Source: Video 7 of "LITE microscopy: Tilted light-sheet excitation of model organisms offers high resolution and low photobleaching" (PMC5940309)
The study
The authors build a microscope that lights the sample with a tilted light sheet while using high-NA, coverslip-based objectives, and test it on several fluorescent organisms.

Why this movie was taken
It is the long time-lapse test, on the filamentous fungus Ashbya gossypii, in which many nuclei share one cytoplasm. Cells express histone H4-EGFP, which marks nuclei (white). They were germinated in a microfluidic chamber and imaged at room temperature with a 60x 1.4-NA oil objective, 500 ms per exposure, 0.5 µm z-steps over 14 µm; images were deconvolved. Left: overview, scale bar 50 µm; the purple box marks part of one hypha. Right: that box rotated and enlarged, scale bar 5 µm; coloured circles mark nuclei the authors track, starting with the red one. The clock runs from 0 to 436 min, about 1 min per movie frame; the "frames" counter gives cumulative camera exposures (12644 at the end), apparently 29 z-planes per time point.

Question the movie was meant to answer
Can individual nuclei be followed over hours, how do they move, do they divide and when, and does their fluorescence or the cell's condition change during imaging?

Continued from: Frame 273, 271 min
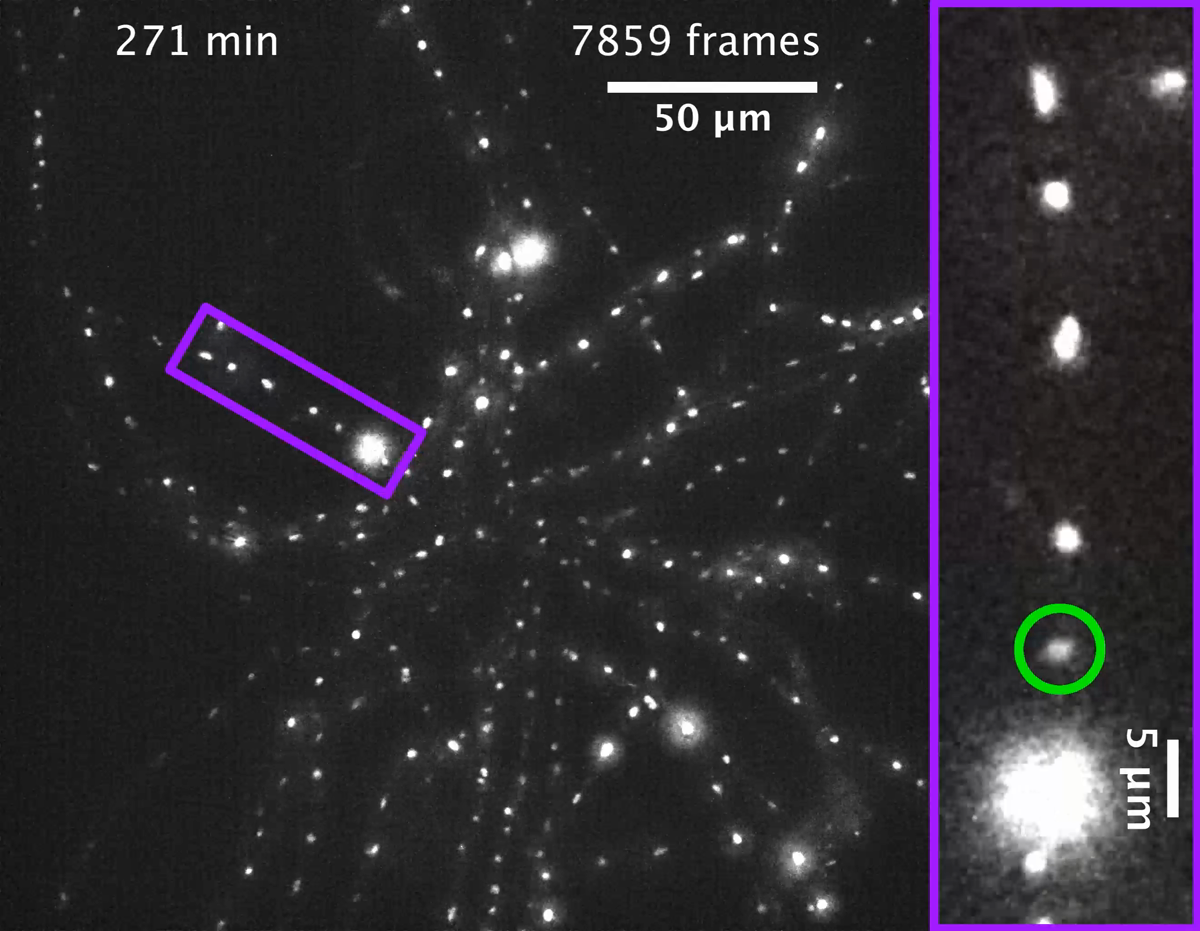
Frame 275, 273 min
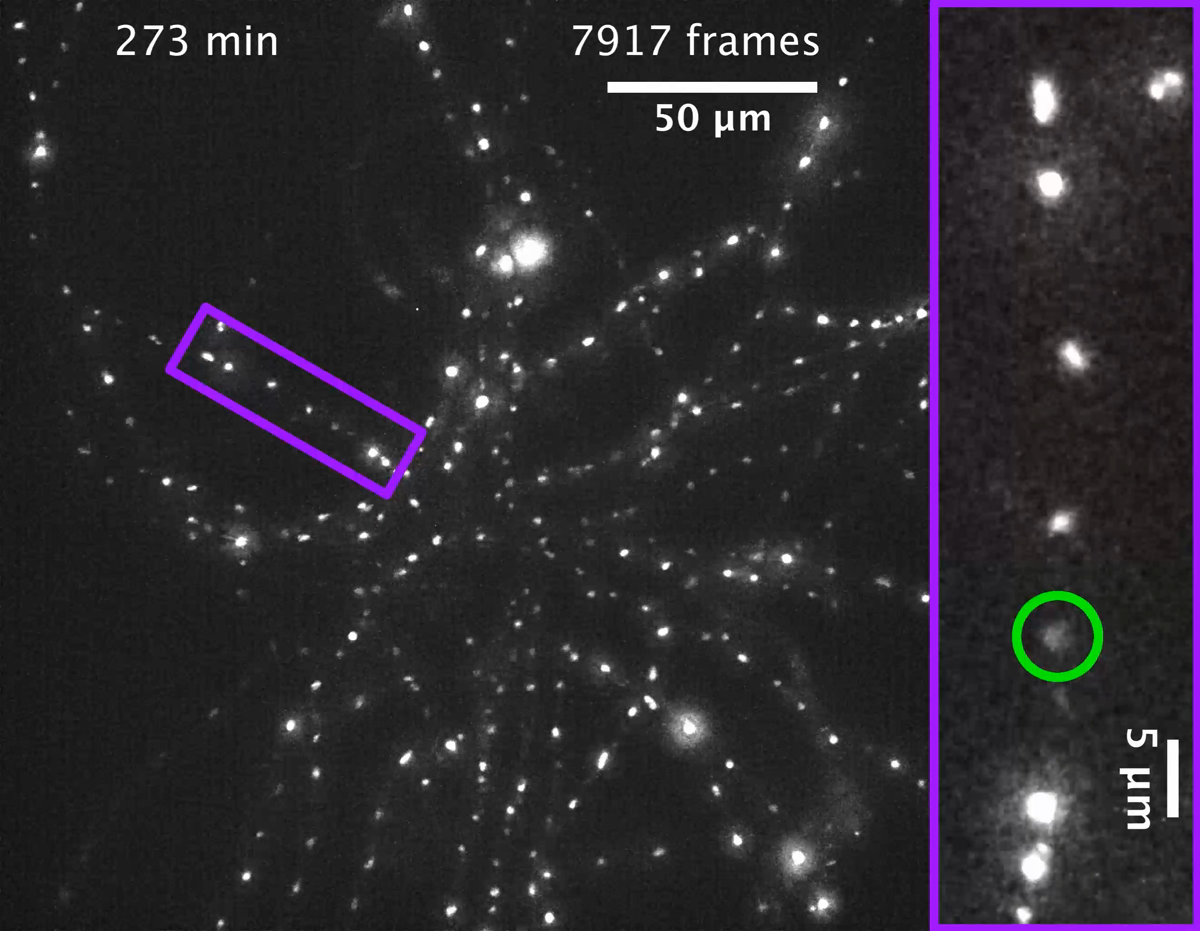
The nuclei of the boxed hypha make small, partly opposed moves of 1 µm or less, the kind of shuttling expected when microtubule and dynein pulls act on each nucleus separately. The tracked nucleus and its sister both slip about 1 µm outward, the sister starting first, while the next nucleus outward goes about 1 µm inward, closing their gap from nearly 13 to under 11 µm. The two outermost nuclei of the row also converge, from about 6.5 to 5.5 µm.

The inner neighbour loses its flare within two minutes, leaving a compact nucleus in nearly the same place. Such rapid reversal supports an optical or processing cause over a change in histone content.

The tracked nucleus dims and looks diffuse, and a faint body is visible about 4 µm inward of it. A similar faint body lay there from about 252 to 266 min, so it is more likely a separate nucleus at another depth than the product of a division only about 27 min after the last. The side nucleus now looks two-lobed, with parts about 1 µm apart, which could be early division or overlap.

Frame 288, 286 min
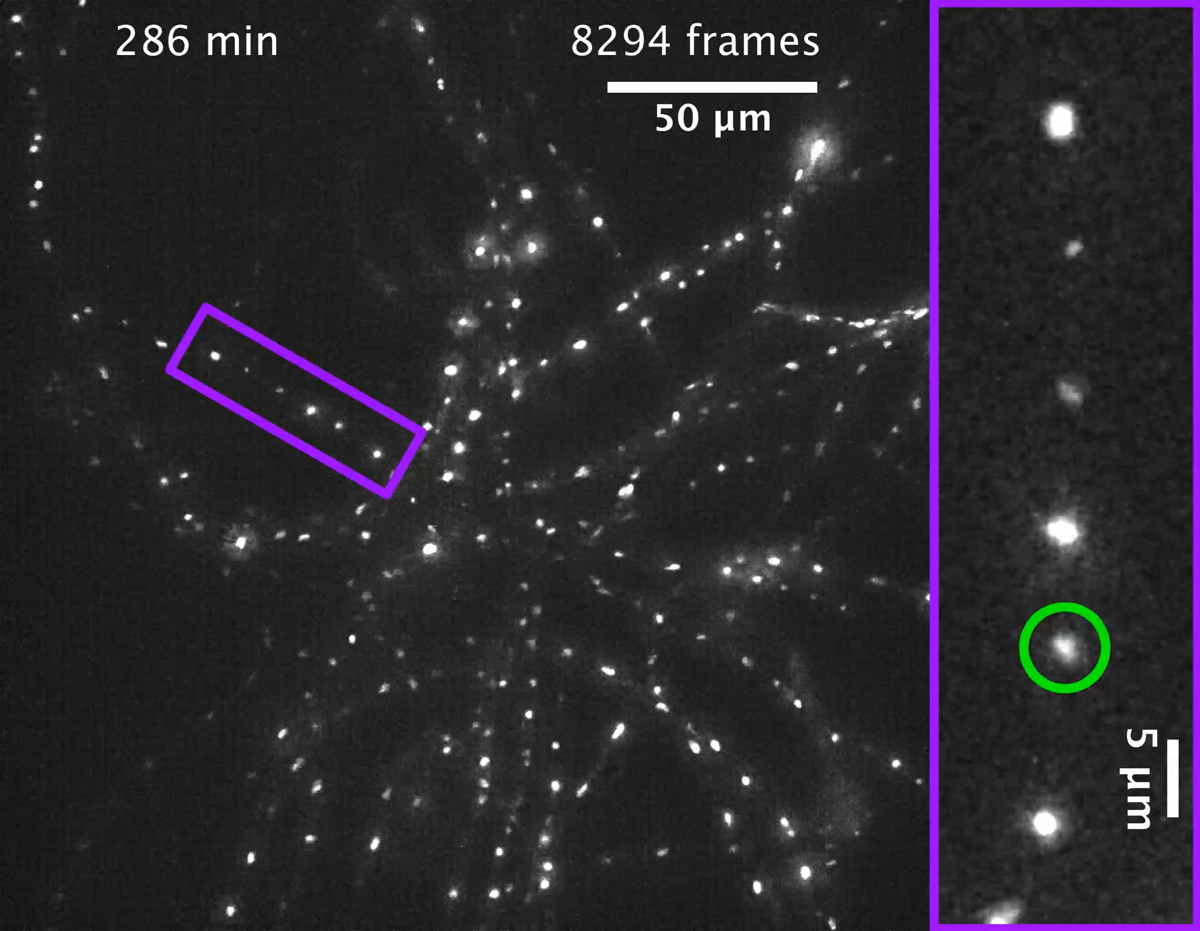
One hypha on the far side of the colony changes abruptly, while the boxed hypha behaves as before. The far hypha's nuclei are separate beads at 283 min, smeared at 284 min, and by 286 min their H4-EGFP runs as a nearly continuous streak about 40 µm long. So sudden a change along one hypha suggests local damage or collapse, perhaps with chromatin squeezed or spilled by flow, but walls and viability are unlabelled.

In the boxed hypha the second nucleus from the outer end moves steadily toward the colony centre, about 6 µm by 282 min, then jumps over 3 µm back. The outermost lunges about 5 µm inward between 275 and 277 min and recoils 3 µm by 279 min, as its neighbour keeps moving inward. These differently timed reversals fit dynein pulls on single nuclei followed by microtubule-based separation better than shared flow.

The tracked nucleus and its sister end within 1 µm of where they began, about 7.5 µm apart and undivided 40 min after mitosis. Their inner neighbour flares at 279 min and recovers by 282 min, again too fast for histone synthesis. The two-lobed side nucleus disappears after 279 min, so its suspected division remains unproven.

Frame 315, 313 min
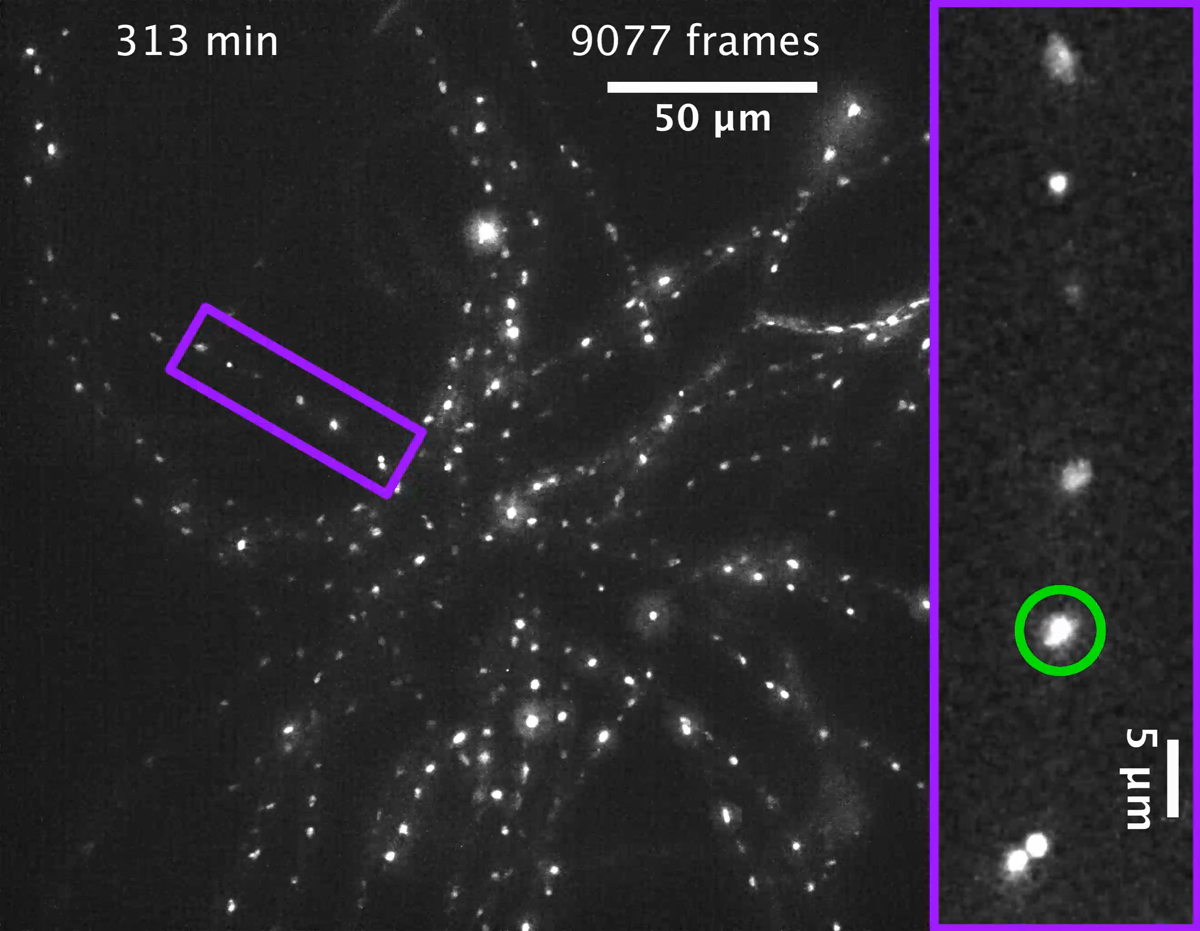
The outer part of the boxed row is carried away from the colony centre, reversing its earlier inward packing, while the tracked nucleus ends within about 1 µm of its start, in interphase. Its sister travels about 5 µm outward by 303 min, then falls back nearly 2 µm, so their gap widens from 7.5 to nearly 12 µm and ends near 10. The next nucleus goes about 9 µm outward and at 302 min touches the second nucleus from the outer end, which has come inward; within two minutes they are about 6 µm apart again. The outermost ends about 4 µm farther out. Shared direction suggests flow, but the meeting, recoils and nearly stationary tracked nucleus imply microtubule–dynein forces too.

The inner neighbour becomes part of a pair by 295 min. A nucleus was already entering from the colony side, so a meeting is likelier than mitosis. The pair parts to about 4 µm at 304 min, then lies side by side at 313 min, as if starting to pass.

The streaked hypha across the colony stops moving: from about 290 min its label stays fixed while nuclei in neighbouring hyphae keep shuttling. Lost transport fits a damaged or dead compartment better than dense but active nuclei. The boxed nuclei stay active and the tracked one undivided 67 min after mitosis.

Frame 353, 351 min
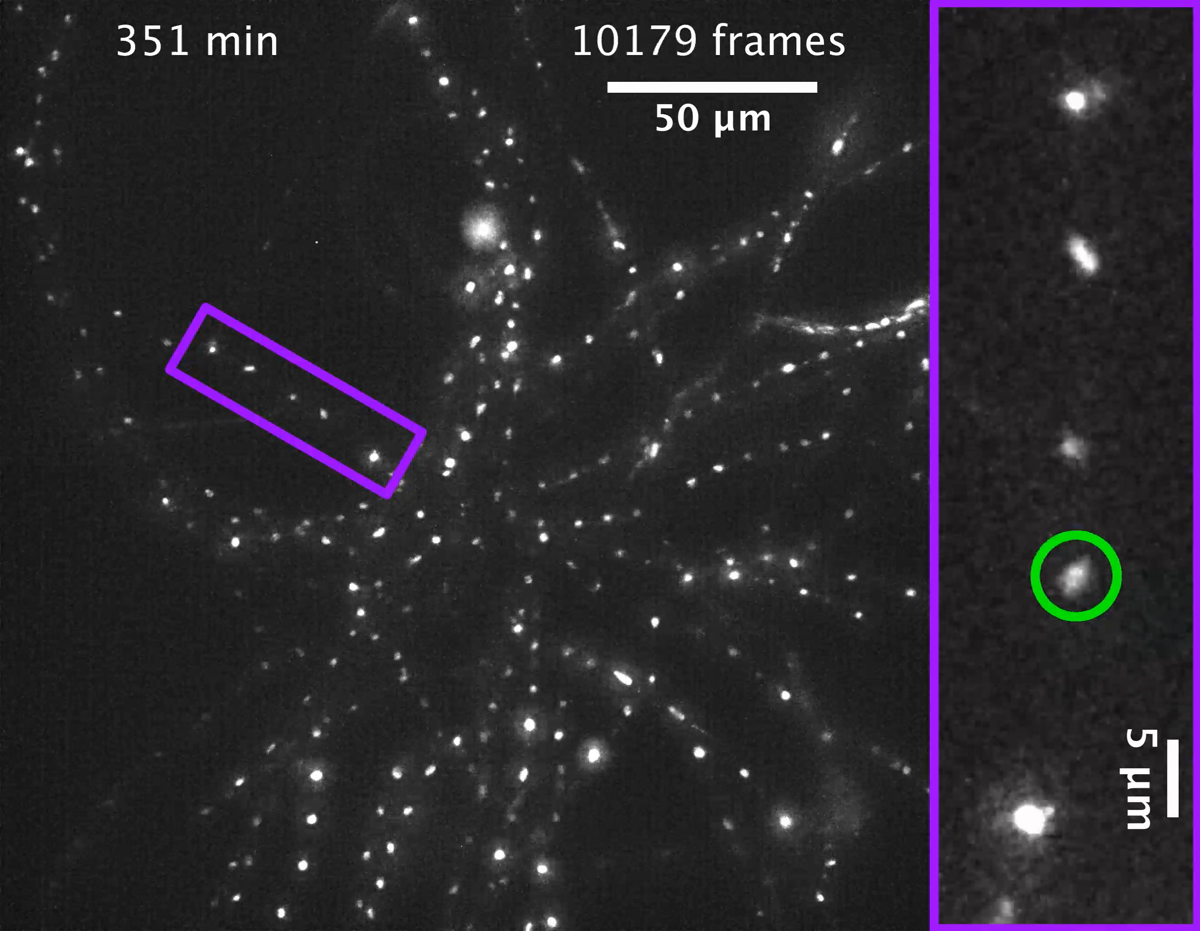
The boxed hypha keeps redistributing its nuclei without a confirmed division. The tracked nucleus is about 113 min past the separation of its chromatin at 237–239 min, already longer than its first cycle of about 93 min but short of its 140 min one. It moves about 3 µm outward by 320 min, falls nearly 3 µm back by 335 min, then ends about 3.5 µm outward of its start after a late step at 350–351 min. Its sister lunges about 4 µm outward by 319 min, slides 5 µm back by 329 min and goes out and in again, so their gap swings between about 12 and 8 µm. Farther out, one nucleus creeps steadily outward by about 5 µm. Steady drift beside reversals suggests weak flow or sustained pulling plus microtubule–dynein forces on individual nuclei.

The inner pair parts to about 4.5 µm at 319 min, rejoins by 332 min and nearly overlaps at 351 min, so any passing remains unproven. The first nucleus beyond the sister is elongated at times from 335 min, perhaps approaching mitosis, but stays single. The outermost drifts sideways and fades from the row, again fitting a branch or crossing hypha.

The tracked nucleus is brightest at 332–338 min and becomes dim and grainy by 351 min; depth change or chromatin decompaction remains possible.

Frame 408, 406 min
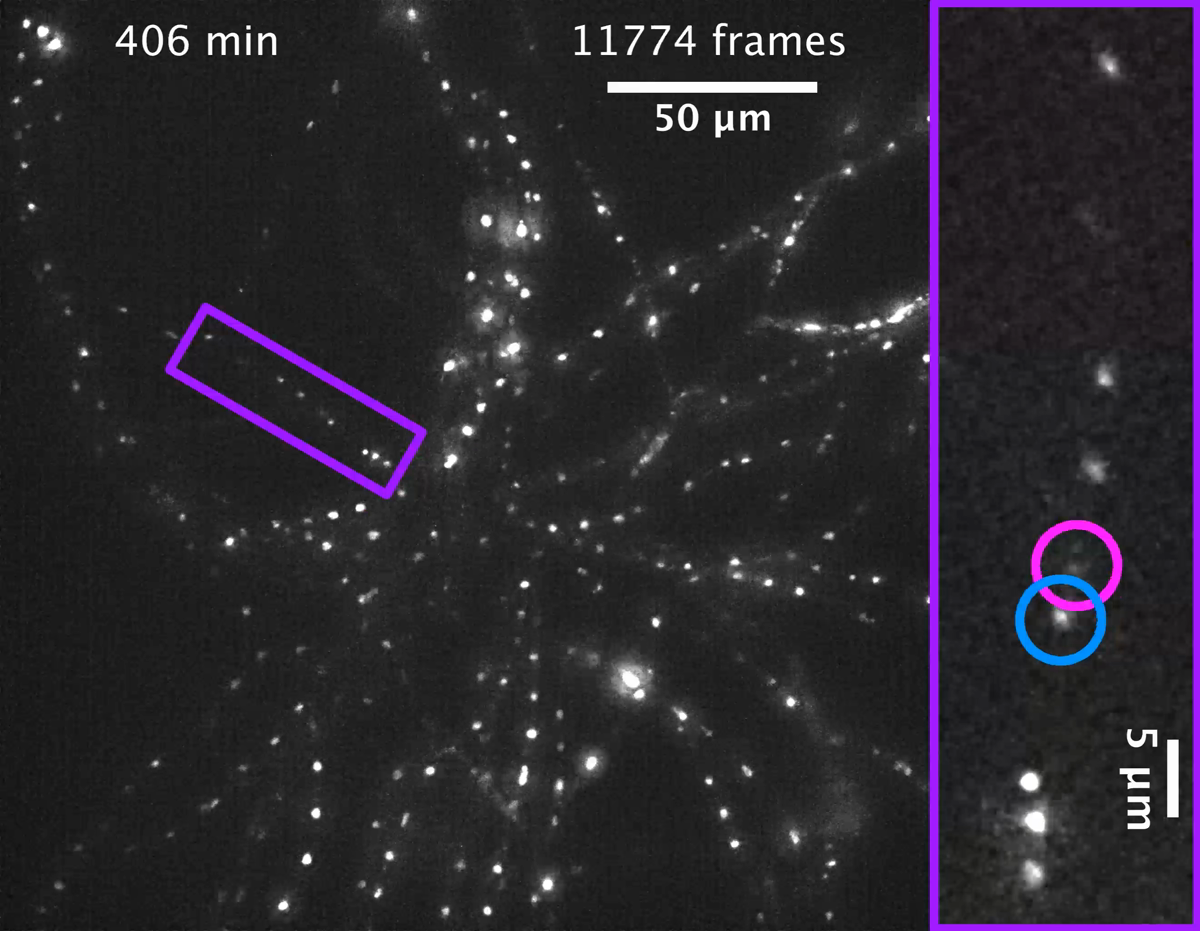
Both daughters of the mitosis completed by 246 min now divide, out of step. The sister is single and faint at 379 min, elongates at 384 min, forms two dim bodies nearly 3 µm apart by 388 min, and these lie about 7.5 µm apart by 397 min. The tracked nucleus drifts 2–3 µm inward by 369 min and slowly back, elongates from about 400 min, and by 404 min is two bodies, 3.5 µm apart at 406 min with the outer very faint. The row gains two nuclei, fitting spindle-driven separations about 17 min apart and supporting nuclear-level timing in shared cytoplasm.

Counted from one chromatin separation to the next, the cycles last roughly 148 min for the sister and 165 min for the tracked nucleus. That lineage has slowed since its first cycle of about 93 min; natural variability, changing nutrients or cumulative light could explain this, but division continues after 11,500 exposures.

The nucleus elongated at 351 min stays single, so its shape was not a prelude to imminent mitosis. The inner pair and a third nucleus from the colony side resolve into a three-nucleus file, with passing still unproven.

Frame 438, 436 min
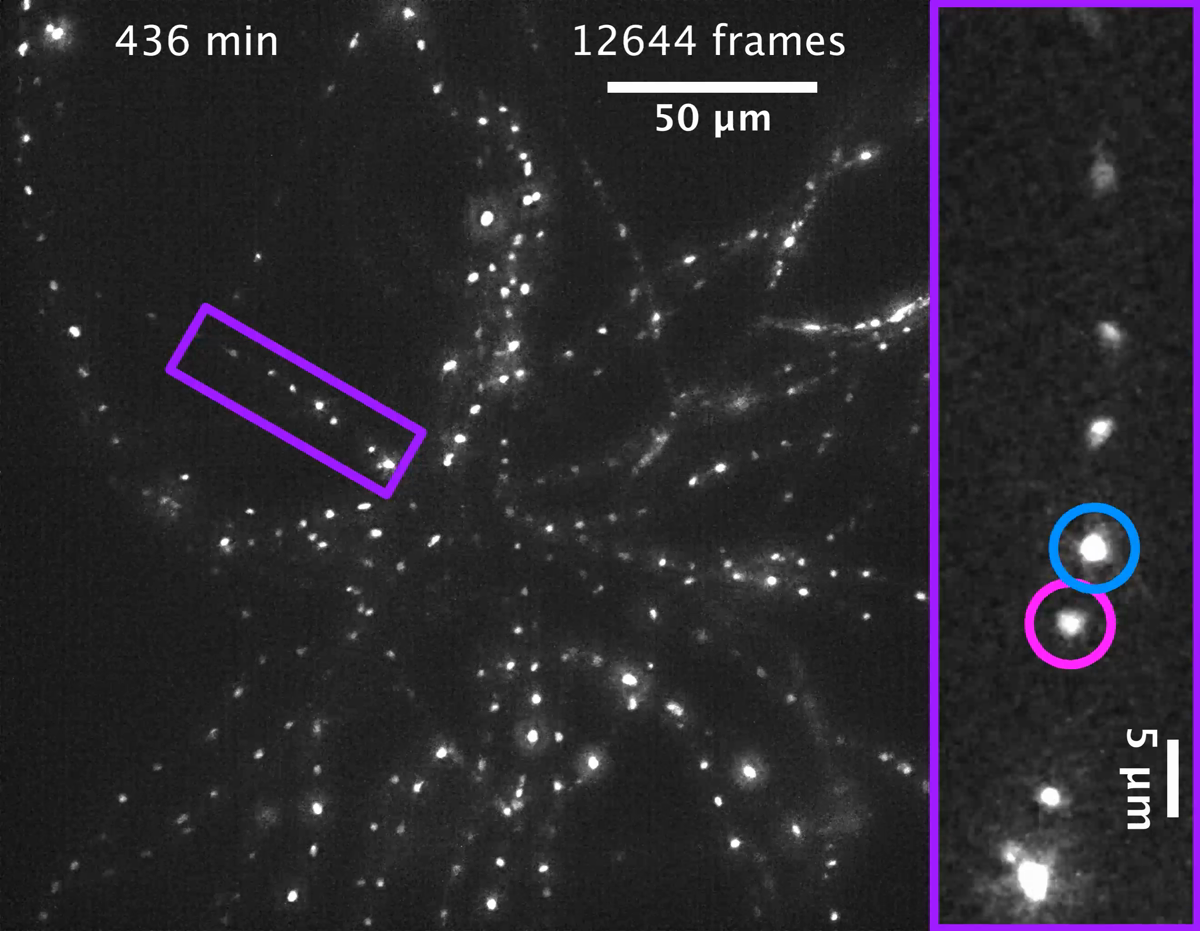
The tracked daughters from the 406-min division stay apart as two nuclei, and the authors' labels indicate that they pass each other. Their gap is about 4 µm until 416 min and narrows to about 3 µm at 418 min. One minute later the original inner daughter is marked about 2.5 µm outward of its sister, having gone nearly 5 µm outward while the sister went about 1 µm inward, and by 421 min they are over 4 µm apart. Dynein pulling on separate microtubules could produce such bypassing, known in Ashbya. The brighter sister can be followed across this step, but the other fades just before it, so its identity rests on the authors' tracking.

The two nuclei just outward travel about 9 and 5.5 µm outward, then partly return. From 431 to 436 min the row from the sisters outward moves 1–3 µm inward, suggesting flow or shared pulling in addition to individual forces.

The very faint daughter brightens by 411 min, and both are bright at 436 min, so their dimming reflected depth more than bleaching. This lineage completed four divisions across 12,644 exposures, so the boxed hypha remained active. Its longer later cycles, and the streaked hypha that still lies motionless across the colony, leave light stress possible.

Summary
Ashbya hyphae house many nuclei in one cytoplasm, each dividing and moving largely on its own schedule. H4-EGFP shows the tracked lineage dividing four times, with chromatin separating at about 2–4, 96–97, 237–239 and 402–404 min. Its three complete cycles lasted roughly 93, 140 and 165 min. Other nuclei in the boxed hypha divided or probably divided near 21, 57–60, 173, 192 and 199 min, and the tracked nucleus's sister near 386 min, so division was asynchronous. Between divisions, nuclei shuttled, lunged several µm and recoiled, met and separated. Rows sometimes shifted together, outward by 147 and 299 min and inward by 120 min, suggesting flow. Opposed and unequal steps suggest added microtubule and dynein forces, known from other Ashbya work but unlabelled here. New nuclei were spaced apart within minutes of division. The authors' labels have the last two daughters passing each other at 418–419 min. In the hypha on the boxed side of the colony, leading nuclei advanced to the edge of the field by about 246 min, probably behind a growing tip. Across the colony, one hypha's separate nuclei smeared into a continuous streak within about three minutes, from 284 min, and then stopped moving.

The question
The movie answers clearly that nuclei move in both directions and divide over hours; the pairs at 7, 97, 246 and 406 min show this. It answers partly whether individuals can be followed. Identity is strong through most movements but rests on the authors' tracking at the 125–126 min jump and the 418–419 min crossing. Label persists: the number of nuclei detected in the field rises by about a third, and their typical displayed peak brightness stays level through 12,644 exposures. Because the images are deconvolved, partly saturated and possibly rescaled, modest bleaching cannot be excluded. The cell's condition does change locally. The boxed hypha keeps dividing and transporting nuclei, but its cycle lengthens, and another hypha loses all nuclear movement near 290 min. With no unilluminated control, light cannot be separated from nutrients, confinement or chance damage.

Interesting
1. The cycle lengthens in one lineage, and probable sisters differ (about 95 against 140 min, then 148 against 165). This could mean locally set timing, nutrient change or light stress. I am fairly sure of the lengthening if tracking held, and less sure of the sister comparison. Test with many lineages, varied light doses and a mitotic spindle marker.

2. Nuclei that meet often recoil and restore spacing, as after 234 and 302 min, which could reflect repulsion through cytoplasmic microtubules. The movement is fairly certain; the mechanism is a guess. Test by imaging tubulin and a cytoplasmic flow tracer, with dynein mutants or microtubule depolymerisation.

3. The hypha that streaks from 284 min freezes by about 290 min and stays fixed to the end, while neighbouring hyphae keep moving their nuclei. Sudden, lasting arrest suggests that a hyphal compartment burst or died, with chromatin squeezed along it. Movement during the z-stack or mere crowding cannot easily explain a fixed pattern. I am confident of the smear and the arrest, not the cause. Test with wall, septum, nuclear-envelope and viability markers, and unilluminated controls.

